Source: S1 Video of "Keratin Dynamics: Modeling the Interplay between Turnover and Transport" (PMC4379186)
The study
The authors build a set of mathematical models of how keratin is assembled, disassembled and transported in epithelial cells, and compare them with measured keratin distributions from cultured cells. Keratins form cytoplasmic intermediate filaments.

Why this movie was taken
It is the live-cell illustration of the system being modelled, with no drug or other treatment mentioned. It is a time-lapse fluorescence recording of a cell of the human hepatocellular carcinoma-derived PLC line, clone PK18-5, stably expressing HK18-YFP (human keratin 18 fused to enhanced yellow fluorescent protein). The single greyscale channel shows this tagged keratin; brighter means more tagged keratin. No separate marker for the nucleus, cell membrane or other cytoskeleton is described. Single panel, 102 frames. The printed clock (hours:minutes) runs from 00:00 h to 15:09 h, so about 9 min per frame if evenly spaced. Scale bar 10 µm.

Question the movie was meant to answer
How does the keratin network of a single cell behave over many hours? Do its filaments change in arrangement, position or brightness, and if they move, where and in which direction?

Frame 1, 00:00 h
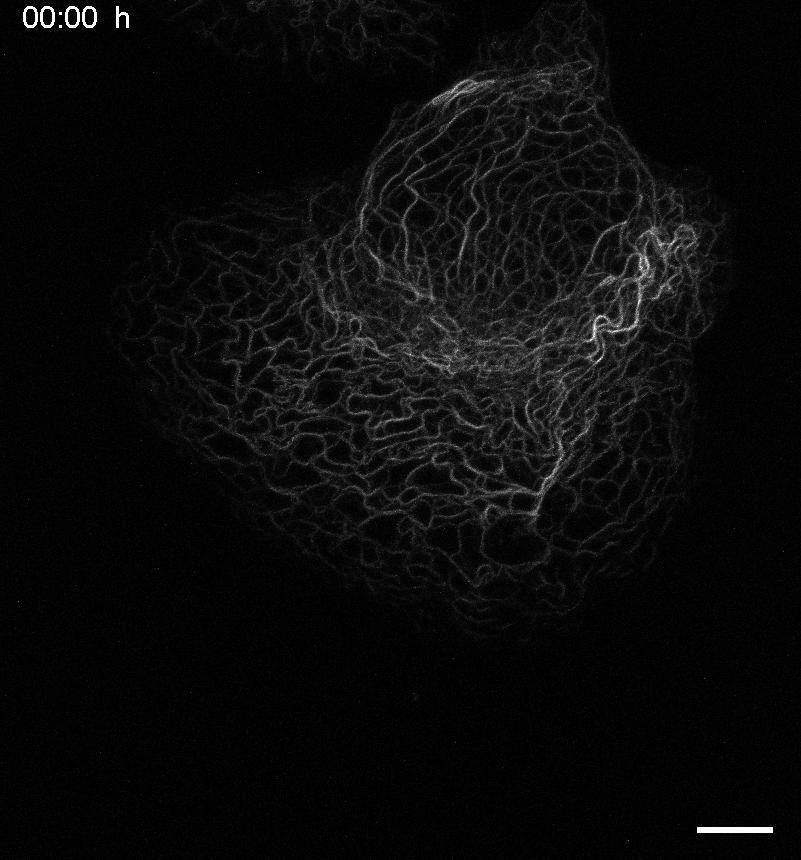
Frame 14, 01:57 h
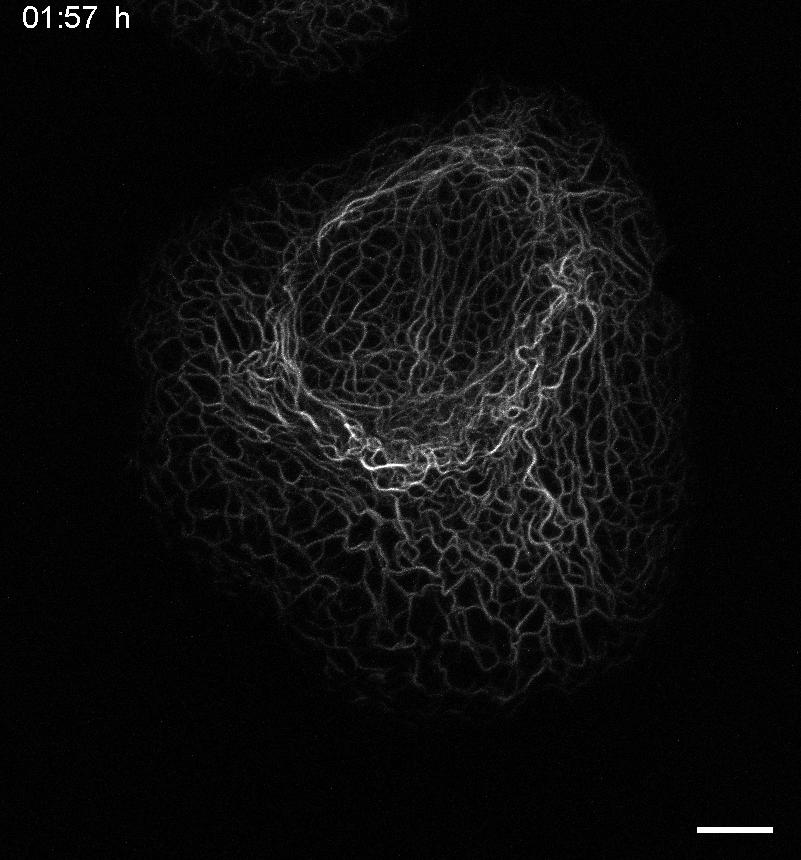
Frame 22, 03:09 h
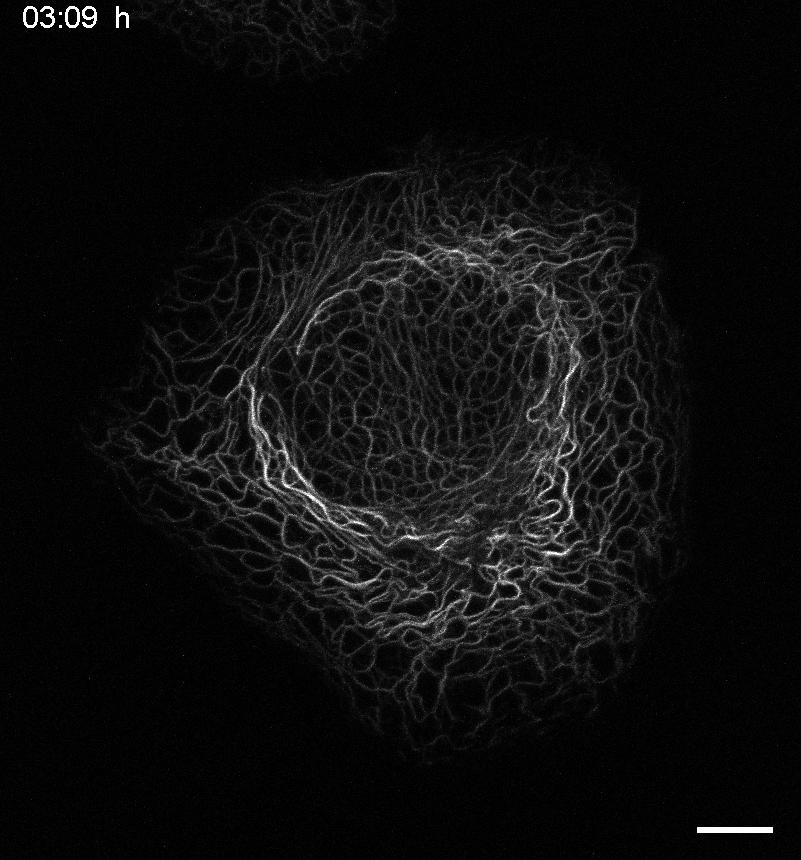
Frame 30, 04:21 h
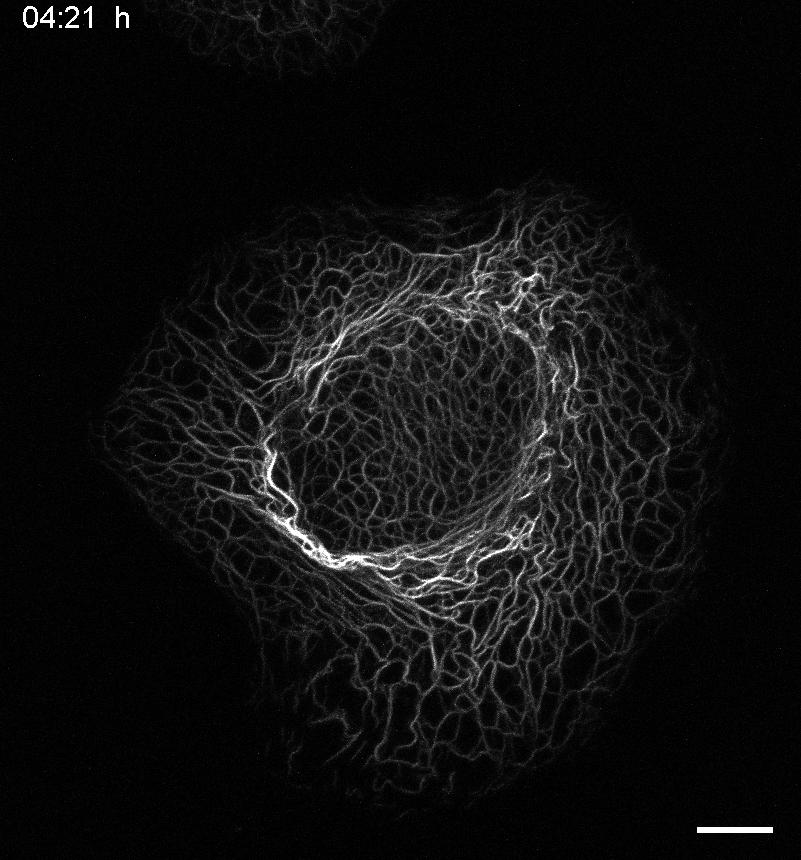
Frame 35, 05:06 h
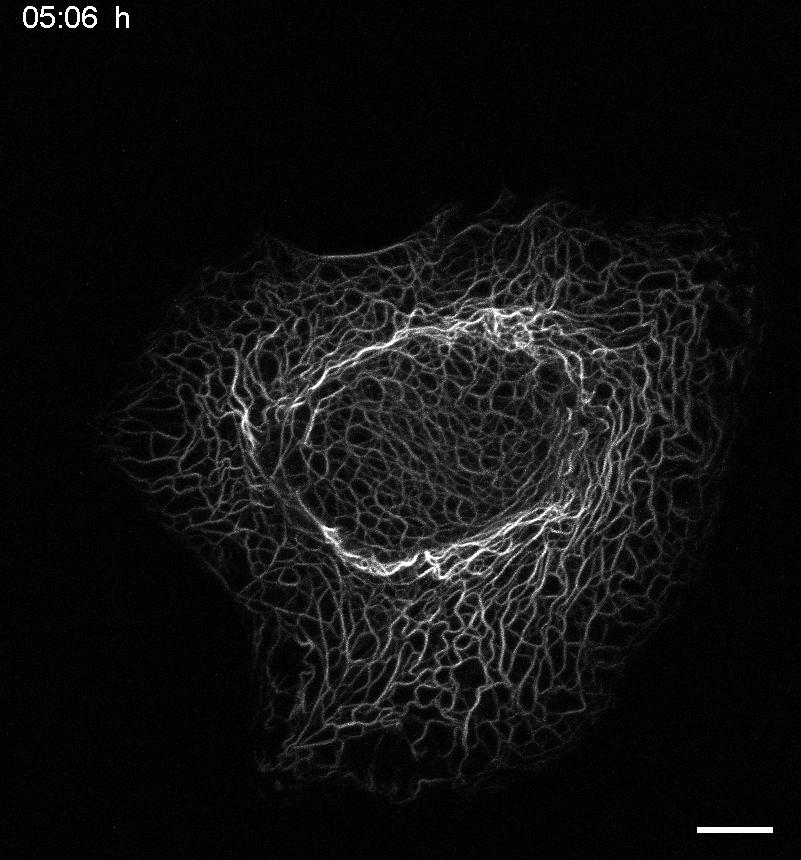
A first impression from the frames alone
The cage is very large for a single ordinary nucleus. Seen: against the 10 µm bar the cage is roughly 35-45 µm across for much of the movie, in a cell roughly 80 µm long. Established knowledge: many cultured epithelial nuclei are about half that width or less. Inference: the cage may surround a polyploid nucleus, several nuclei, or a nucleus plus organelles. Alternatively it may mark the boundary between cell body and lamella, with the fine mesh inside belonging to the basal or dorsal cortex. This matters because the notes read cage translation and rotation as probable nuclear movement. No nuclear marker is present.

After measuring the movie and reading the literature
An unusually wide keratin cage, nucleus unlabelled
In the one liver-cancer cell filmed, the bright keratin ring around the presumed nucleus is about 41 by 34 micrometres, and the mesh inside travels with it while slowly drawing inward; a very large nucleus, a cluster of nuclei or a thick cell body could each explain the size, and nothing in the movie labels the nucleus.

What the ring contains cannot be decided here: the deciding test, a DNA or envelope label with a z-stack, does not exist for this movie. There is one cell.

The ring really is large. With the bar at 76 px for 10 µm, a contour on the ring over frames 1-70 has median axes of 41 by 34 µm and encloses 1087 µm², about a quarter of the footprint. The trace fails after about frame 79. The cell is about 84 µm long early and 97-107 µm later. A grossly wrong bar is unlikely: the narrowest isolated filaments are about 0.3 µm wide, and Fig 1's own bar gives about 44 µm in a closely matching view.

I used motion as indirect evidence. The enclosed mesh translates with the annulus around it (r 0.92 and 0.91) and with the ring centroid over nine blocks (r 0.91 and 0.88). It fits rigid motion better than every measured off-centre patch in 48 of 69 intervals, and fails to in 21. It turns counter-clockwise in 81 of 101 intervals, and the two halves of the core turn together (rho 0.77).

Three results limit this. The mesh draws inward in 52 of 69 intervals, adding up to 0.71 of its linear size by frame 69, although the ring area does not fall with it. Rotation averages zero in frames 50-69, and most of it comes late, when the ring is breaking up. And the departure from rigid motion grows smoothly with radius, without a step at the ring. So the mesh is carried by the central body but is not a rigid marker of it.

A substrate-fixed cortex is therefore unlikely. An enlarged nucleus or nuclear cluster is my preferred inference (65%), but a thick cell body with an ordinary nucleus under a contracting keratin cap (about 28%) could move alike. Mesh-hole brightness showed no nuclear void. Ploidy and nucleus number cannot be read.

The searched passages of the source paper do not mention the size. Its model puts the nuclear envelope at ±7.5 µm in a normalised 45 µm cell, from averages of other cells; its Figs 2 and 3 already have a slow centre and faster periphery. The nearest paper opened, on A431 cells, describes inward flow around a stable perinuclear cage. Left as new is only this cell's cage size, travel, intermittent turning and mesh convergence. Giant nuclei that scale with spreading are known in cancer cells; I found no nuclear size for this line.

Observation confirmed; cause undecided; low interest.

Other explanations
(a) Ordinary-size nucleus plus organelles in a thick cell body, ring at the body/lamella boundary (about 28%). For: gradual kinematic edge, mesh converging inside a ring of steady size, ring opens late. Against: no smaller inner outline seen in frames 8-59; core and ring move together. (b) Interior mesh is substrate-fixed or independently flowing basal cortex (about 5%). Against: core translates with ring, r about 0.9, up to 9 µm/h early. For: the convergence just described. A cap or cortex dragged by the core and contracting is not excluded and is compatible with any content. (c) Two or more nuclei (inside the 65%). For: elongated ring at times (45 x 28 µm, frame 36). Against, weakly: one smooth outline; left and right halves turn together (rho 0.77), though a cluster under one mesh could too. (d) Wrong scale bar (<3%): filament widths, Fig 1 bar (same source, so not independent). (e) Contour error: small in frames 1-70, serious after about 79.

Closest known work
Nearest: PMC4805305 (opened at passages), A431 cells: keratin flows inward from the periphery with almost no movement 'underneath the nucleus where keratin filaments form the stable perinuclear cage'. Same: cage, fast inward periphery, slower centre. Differs, and what is left as new: the cage here is about 41 x 34 µm, travels, turns intermittently, and its mesh converges; no such measures in the passages read. PMC7067805 (opened at passages): migrating keratinocytes, inward flow lowest near the nucleus, cage-like structure; no cage size there. PMC8979588 (opened at passages): 3D perinuclear keratin in MDCK, HaCaT and RPE cells; not PLC. PMC13558057 (opened at passages): nucleus in and escaping from a keratin cage under stretch. PMC13378562 (opened at passages): giant cancer-cell nuclei whose volume and area scale with spreading; no keratin cage measured. PMC7246489 (opened at passages): keratin in PLC cells, no nuclear size in the passages read. No measured PLC/PRF/5 or PK18-5 nuclear size found; papers outside open PMC not reachable.

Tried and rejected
Near-rigid cage turning in the same direction throughout, as I first wrote: rejected, since rotation pauses in frames 50-69 and the core converges in 52 of 69 intervals with a robust sub-pixel fit; I had earlier set the convergence aside as outliers, wrongly. Sharp kinematic edge at the ring: not found. Floor brightness in mesh holes as nuclear-exclusion test: inside 11-18 up to frame 70, outside 8-17, no void. Skeleton density: only modestly higher inside, 1.2-1.3 vs 1.0-1.1 per µm, not diagnostic. Ring areas after about frame 79 not used. One dense tracking run returned nothing and was replaced.

